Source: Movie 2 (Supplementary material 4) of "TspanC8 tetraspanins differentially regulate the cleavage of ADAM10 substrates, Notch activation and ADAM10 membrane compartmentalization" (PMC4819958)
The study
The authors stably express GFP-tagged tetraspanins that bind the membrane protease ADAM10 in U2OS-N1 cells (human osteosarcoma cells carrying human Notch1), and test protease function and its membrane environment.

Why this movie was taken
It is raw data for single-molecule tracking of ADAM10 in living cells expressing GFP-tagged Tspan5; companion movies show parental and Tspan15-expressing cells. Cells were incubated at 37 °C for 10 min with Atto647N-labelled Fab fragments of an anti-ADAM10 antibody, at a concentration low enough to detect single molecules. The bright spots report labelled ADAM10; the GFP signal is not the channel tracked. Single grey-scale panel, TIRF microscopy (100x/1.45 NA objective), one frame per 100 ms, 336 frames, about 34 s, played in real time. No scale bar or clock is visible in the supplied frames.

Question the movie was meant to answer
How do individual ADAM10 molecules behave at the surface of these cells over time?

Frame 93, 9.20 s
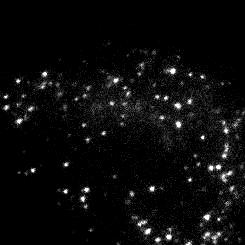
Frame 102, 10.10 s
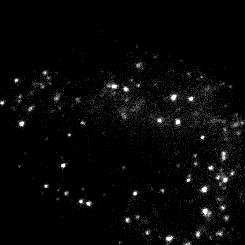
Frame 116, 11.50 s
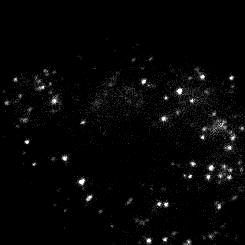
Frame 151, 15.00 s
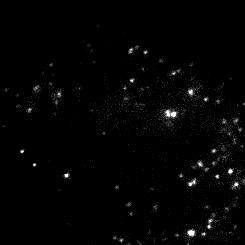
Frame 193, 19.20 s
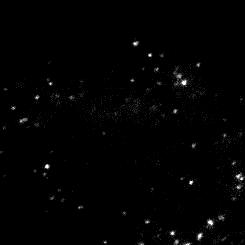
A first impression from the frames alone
One ADAM10 molecule appears to switch from travelling to held to wandering again. Seen: a spot travels inward from about 9.8 s, halts at 11.5 s, keeps its place to about 15.8 s, then creeps away through 19.2 s. The notes report it can be followed frame by frame without a gap. Inference: one molecule was captured for about 4 s and released, so anchoring is a state and not a fixed property of a molecule. The slow creep after release, instead of a return to fast travel, hints at an intermediate state or at a trap that is itself loosening. The background does not predict this.

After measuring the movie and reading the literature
One ADAM10 spot stops, then moves again
A single labelled ADAM10 spot moving over the cell surface slowed sharply for 4.3 seconds and then suddenly moved as freely as before, which fits the 'mixed' motion the paper already counts in about a fifth of ADAM10 tracks.

Two tests the claim needs could not be met. Whether Tspan5 sits at the holding site cannot be tested, because the movie has no GFP channel. And the hold, tested for confinement, could not be told from slow free diffusion (p=0.20).

What is seen is one track. A spot near the lower-left edge moves across the membrane from frame 106, slows sharply at 116, stays slow for 4.3 s, and leaves in a single 3.1-pixel jump between frames 159 and 160. Its apparent diffusion coefficient goes from about 0.18 to 0.012 and back to 0.14 um2/s. Neither a constant random walk nor shuffling its own steps gives this contrast. Through both switches there is no gap, no near neighbour and no shift of other spots, and brightness is equal across release.

Parts of the first account fail. The stretch from 9.8 to 10.4 s belongs to a spot three times dimmer, joined by a 3.7-pixel shift, and may be another molecule. There is no slow creep after release: step sizes before and after do not differ, and net travel is less only because the path turns more. Among 19 similar tracks, 8 were slower just after release than before, 11 were not. That removes the evidence for an intermediate state. Nor did the trap visibly loosen; the tightest stretch ended shortly before release. The straight approach is unusual but picked.

Free-held-free tracks occur in 5 of 209 eligible tracks here, 9 of 183 in the parental movie and 5 of 138 in the Tspan15 movie, above all 40 shuffled runs each; a looser rule is not above shuffles in two of three. So added Tspan5 is not required. With one cell per condition I draw no rate comparison.

The best explanation is transient slowing or confinement. That being held is a state and not a fixed property fits this track, but the source paper already says so: it defines 'mixed trajectories' as Brownian and confined motion within one track, and plots them as 21 % of ADAM10 tracks in Tspan5 and parental cells and 15 % with Tspan15. The nearest other work opened, the tracking group's review, reports CD9 trapped in tetraspanin areas and escaping in seconds.

Cause is untested. The still GFP image shows no distinct punctum by eye there, no other spot was seen to stay at the site, and a single fluorophore is unproven, since the spot meets another before vanishing. This illustrates a reported behaviour.

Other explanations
1. Chance pause of a constant-D Brownian walker: gain 61 vs null maximum 11; 0.01. 
2. Slow but unconfined diffusion during the hold (still a state switch): not excluded, p=0.20; 0.35 as description of the hold. 
3. Replacement of one molecule by another at capture or release: no gap or near neighbour, equal brightness at release, small rise at capture; 0.07. At 104-106 about 0.5, so frames 99-104 are dropped. 
4. Stage or focus change: other spots do not shift at 116 or 159; 0.01. 
5. Directed transport before the halt: frames 106-116 straighter than random (p=0.006 for a chosen window), but 13 of 1224 mobile windows in this movie are as straight (null 6), 14/957 and 11/762 in the others (nulls 3, 6). Some excess, which motion blur could cause, so a picked run suffices; active motion 0.15. 
6. Intermediate state or loosening trap: steps not smaller after release; in the 19 free-held-free tracks the first 10 steps after release are slower than the 20 before in only 8 of 19 (flanks were selected to be mobile, so a weak test); the tightest stretch is 141-155, just before release (47 nm); 0.05. 
7. Abortive endocytic pit as the trap: untested; 0.1.

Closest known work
Nearest: PMC4819958 (source, opened): same protein, probe and cells; defines and counts mixed trajectories. Left over here: the timing of one episode (4.3 s, one-frame release), an illustration and not a new result. 
PMC4036545 (review by the tracking group, opened): diffusing CD9 is transiently trapped and escapes 'after a time period in the second range'; same behaviour and time scale, other protein. 
PMC8395132 (opened): mixed = transient confinement for CD9, CD81, CD82. 
PMC3869729 (opened): method for confinement switches along a track; toxin receptor. 
PMC6892437 (opened by keyword only, no tracking words found). 
PMC6226389, PMC2768823 (abstract openings only): hidden Markov confinement and two-state binding. 
The original CD9 paper (source's reference 34) was not found by search.

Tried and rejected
A two-state HMM switch count (29, 17, 22 events; constant-D null 11.5, 12.9, 6.8, null maxima 18, 20, 12) was too unspecific; the parental count was within its null. Change-point counts without flank rule are within the shuffle range for this movie and Tspan15. The rule recovers every injected 15-, 20- and 43-frame hold. Confinement by radius of gyration: not significant. One-step bleaching as proof of a single molecule: spoiled by a merge near frame 220. Reused trap site: none. Rate comparison between cell types: not made, one cell each, unequal contrast and track lengths. The early brightness jump (frames 41-50) precedes this track.

